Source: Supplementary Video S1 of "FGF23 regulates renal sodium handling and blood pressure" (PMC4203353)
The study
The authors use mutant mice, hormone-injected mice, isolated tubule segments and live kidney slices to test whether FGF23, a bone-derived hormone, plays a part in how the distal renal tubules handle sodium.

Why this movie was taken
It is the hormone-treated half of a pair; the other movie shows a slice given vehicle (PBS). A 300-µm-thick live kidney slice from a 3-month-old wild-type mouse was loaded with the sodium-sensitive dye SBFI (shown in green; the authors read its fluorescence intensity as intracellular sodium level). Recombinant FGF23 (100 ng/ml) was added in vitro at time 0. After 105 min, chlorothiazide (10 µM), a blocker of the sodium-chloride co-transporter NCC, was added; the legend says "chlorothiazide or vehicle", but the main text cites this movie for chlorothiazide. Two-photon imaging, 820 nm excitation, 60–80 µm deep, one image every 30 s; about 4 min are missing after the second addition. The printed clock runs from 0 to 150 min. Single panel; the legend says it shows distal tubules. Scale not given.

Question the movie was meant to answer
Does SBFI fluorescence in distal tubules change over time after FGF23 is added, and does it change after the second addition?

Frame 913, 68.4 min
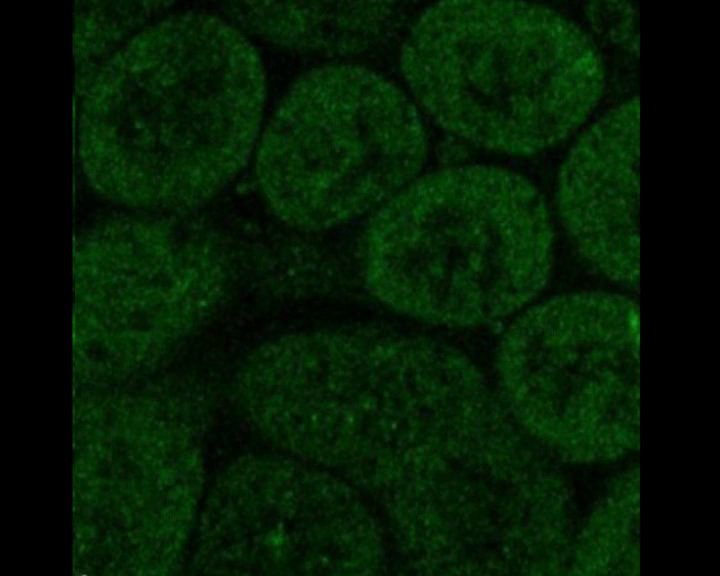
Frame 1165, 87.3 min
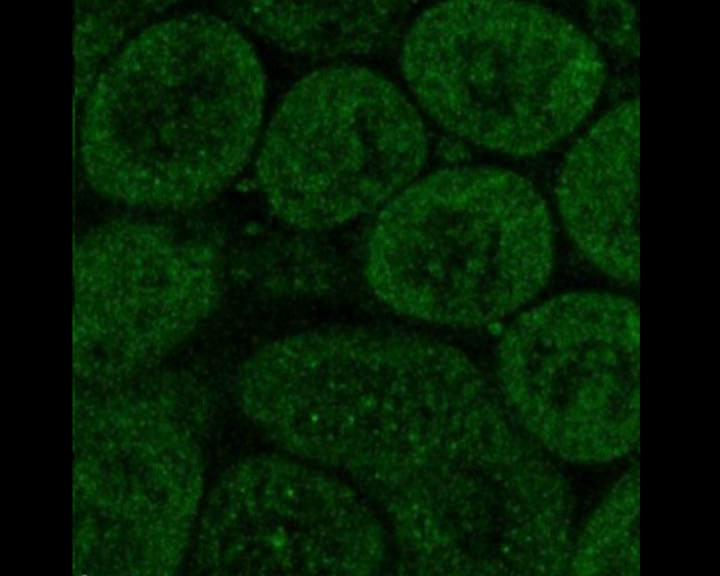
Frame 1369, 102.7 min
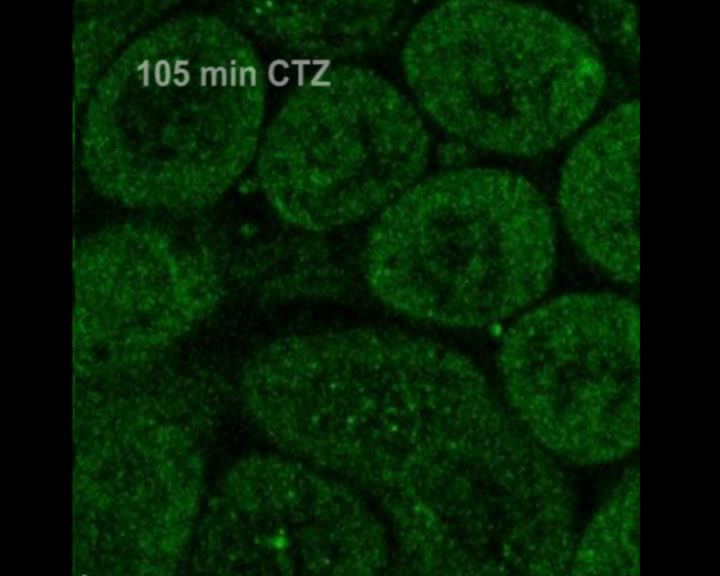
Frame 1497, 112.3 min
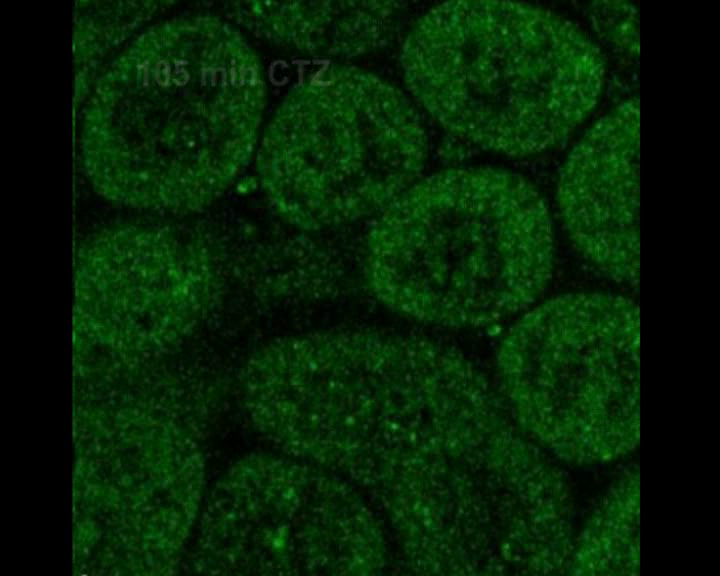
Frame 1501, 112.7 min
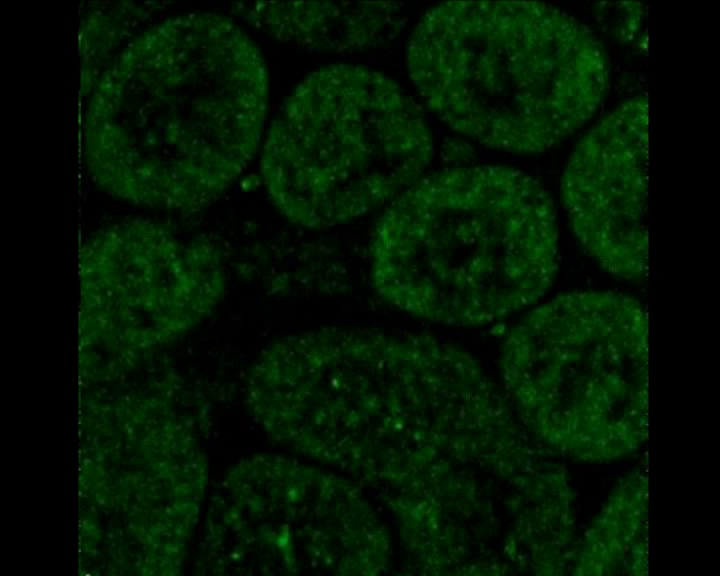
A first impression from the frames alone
Bright specks build up in one broad tubule while compact tubule walls stay nearly speck-free. Seen: after the plane change this tubule has few specks. They become distinct from about 68-77 min and are larger and brighter by 128-148 min, when many sit beside dark holes. The growth continues while compact walls dim. The specks are already clearer by 98-107 min, so the black-level drop at 112.7 min cannot be the whole cause. Known: proximal tubule cells have a large endocytic and lysosomal system and strong autofluorescence, and AM-loaded dyes can enter organelles. Inference: dye may be moving from cytosol into lysosomes, or autofluorescent vesicles may be accumulating in stressed cells. Either would affect a whole-tubule intensity reading, and would suggest this profile is proximal although the legend says distal. Focal drift is the main rival.

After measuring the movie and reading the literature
Bright specks grow in place in two tubules
In one hormone-treated mouse kidney slice loaded with a sodium dye, 13 specks in two tubules brightened strongly in place over about 90 minutes while none did in eight neighbouring tubules; dye or autofluorescent material collecting in vesicles is the simplest explanation, but it was not tested.

What the specks are made of, which organelle holds them and which tubule segment they lie in are all untested here. What is seen is firm. Of the 14 brightest late sites in each of 11 tubule profiles, 9 of 14 grew strongly in the broad tubule and 4 of 14 in the round profile below it; a third profile gave 1 of 14, and the remaining eight gave 0 of 112. Sites picked from early frames gave the same pattern. The eight clearest specks in the broad tubule gained more than fourfold in integrated signal and widened.

So the first reader was right about growth but wrong about one tubule. The split is also not absolute: compact-tubule sites rose up to twofold with the general brightening before 105 min, and two dots between tubules brightened as well.

Display exaggerates the late contrast. Black level drops by about 17 levels at 112.7 min and about 4 more at 130 min, with gain essentially unchanged. Yet 9 of 14 broad-tubule sites had already grown before the first step.

Focal drift remains the main rival. The fine texture of compact tubules stays near 0.8 correlated to the end, against 0.1-0.25 during the real early drift. But the broad tubule's own texture, specks masked, falls from 0.80 to 0.67, so a local shift there is possible.

The likeliest biology is ordinary: dye or autofluorescent material collecting in vesicles. SBFI was loaded at 37 C, where compartmentalisation has been reported, and proximal tubules carry the autofluorescence in multiphoton kidney imaging. The vehicle movie gave 0 of 70. That counts against a cause of loading and time alone, unless no comparable tubule was in that field; with one slice per arm it cannot show a hormone effect, and Fig 3F shows granules in vehicle tissue.

For the paper the consequence is small: specks make up 1-2.5% of the broad tubule's signal before the step and about 5% at the end. Of more weight, though outside this finding, are that much of the visible fall after chlorothiazide in this movie is a black-level step (the raw data behind Fig 3G were not available), and that two-photon SBFI at 800 nm dims with rising sodium in brain slices.

Decisive test: z-stacks of loaded and unloaded slices with LysoTracker, LTL and NCC labels, with and without FGF23, several slices per arm.

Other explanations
1. Focal drift (about 0.15). For: single plane; plane change near frame 500; bright granules already lie near this tubule's lumen in the first segment; with specks masked, the broad tubule's own texture correlation falls 0.80 > 0.67. Against: compact tubules stay at 0.81-0.85 (frame 533) to 0.79-0.83 (1893), while the same measure fell to about 0.1-0.25 in the real early drift, so it can detect drift. A shift confined to the speckled profiles is not excluded.
2. Black-level step as the cause (0.02). Rejected: 9 of 14 broad sites had grown before it. It does make specks look starker.
3. General brightening (contributes early; not sufficient). Cytosol 29.4 > 43.8, about 1.5-fold, against nearly 3-fold for the broad sites.
4. FGF23-driven vesicle uptake (about 0.05). For: 0 of 70 sites in the vehicle movie. Against: one slice per arm, and granules exist in vehicle tissue in Fig 3F.
5. Cell injury or swelling clearing cytosol round granules (about 0.08). Dark holes are present throughout; the one measured loses contrast after frame 1481. Not excluded as a contributor.

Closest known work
Nearest: PMC3879185 (opened): SBFI compartmentalisation has been reported on loading at physiological temperature, 10-50% of dye. Same dye and temperature; cardiomyocytes, plate reader. What is left: the time course and the restriction to 2 of 11 profiles in a kidney slice.
PMC5045488 (opened): ester dyes can accumulate in intracellular compartments; prostate cancer cells.
PMC8988037 (opened): multiphoton kidney review; proximal tubules identified by autofluorescence, lysosomal autofluorescence must be thresholded. In vivo, no SBFI.
PMC5329072 (opened): two-photon SBFI at 800 nm dims as sodium rises, in brain slices; bears on the movie's readout, not on specks.
PMC4203353 (source, opened): granules in Fig 3F, uncommented.

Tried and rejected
- Black-level step as the cause: rejected.
- Gain change: no sign.
- Selection bias: early-chosen sites grow too, and random sites give 0 of 800 in unspeckled profiles.
- Spot counts by LoG threshold rise everywhere with general brightness and do not discriminate.
- Specks as the cause of the whole-tubule rise: too small.
- First drift script returned nothing; repeated.
- The claim of 'one tubule': corrected to two, a third marginal.

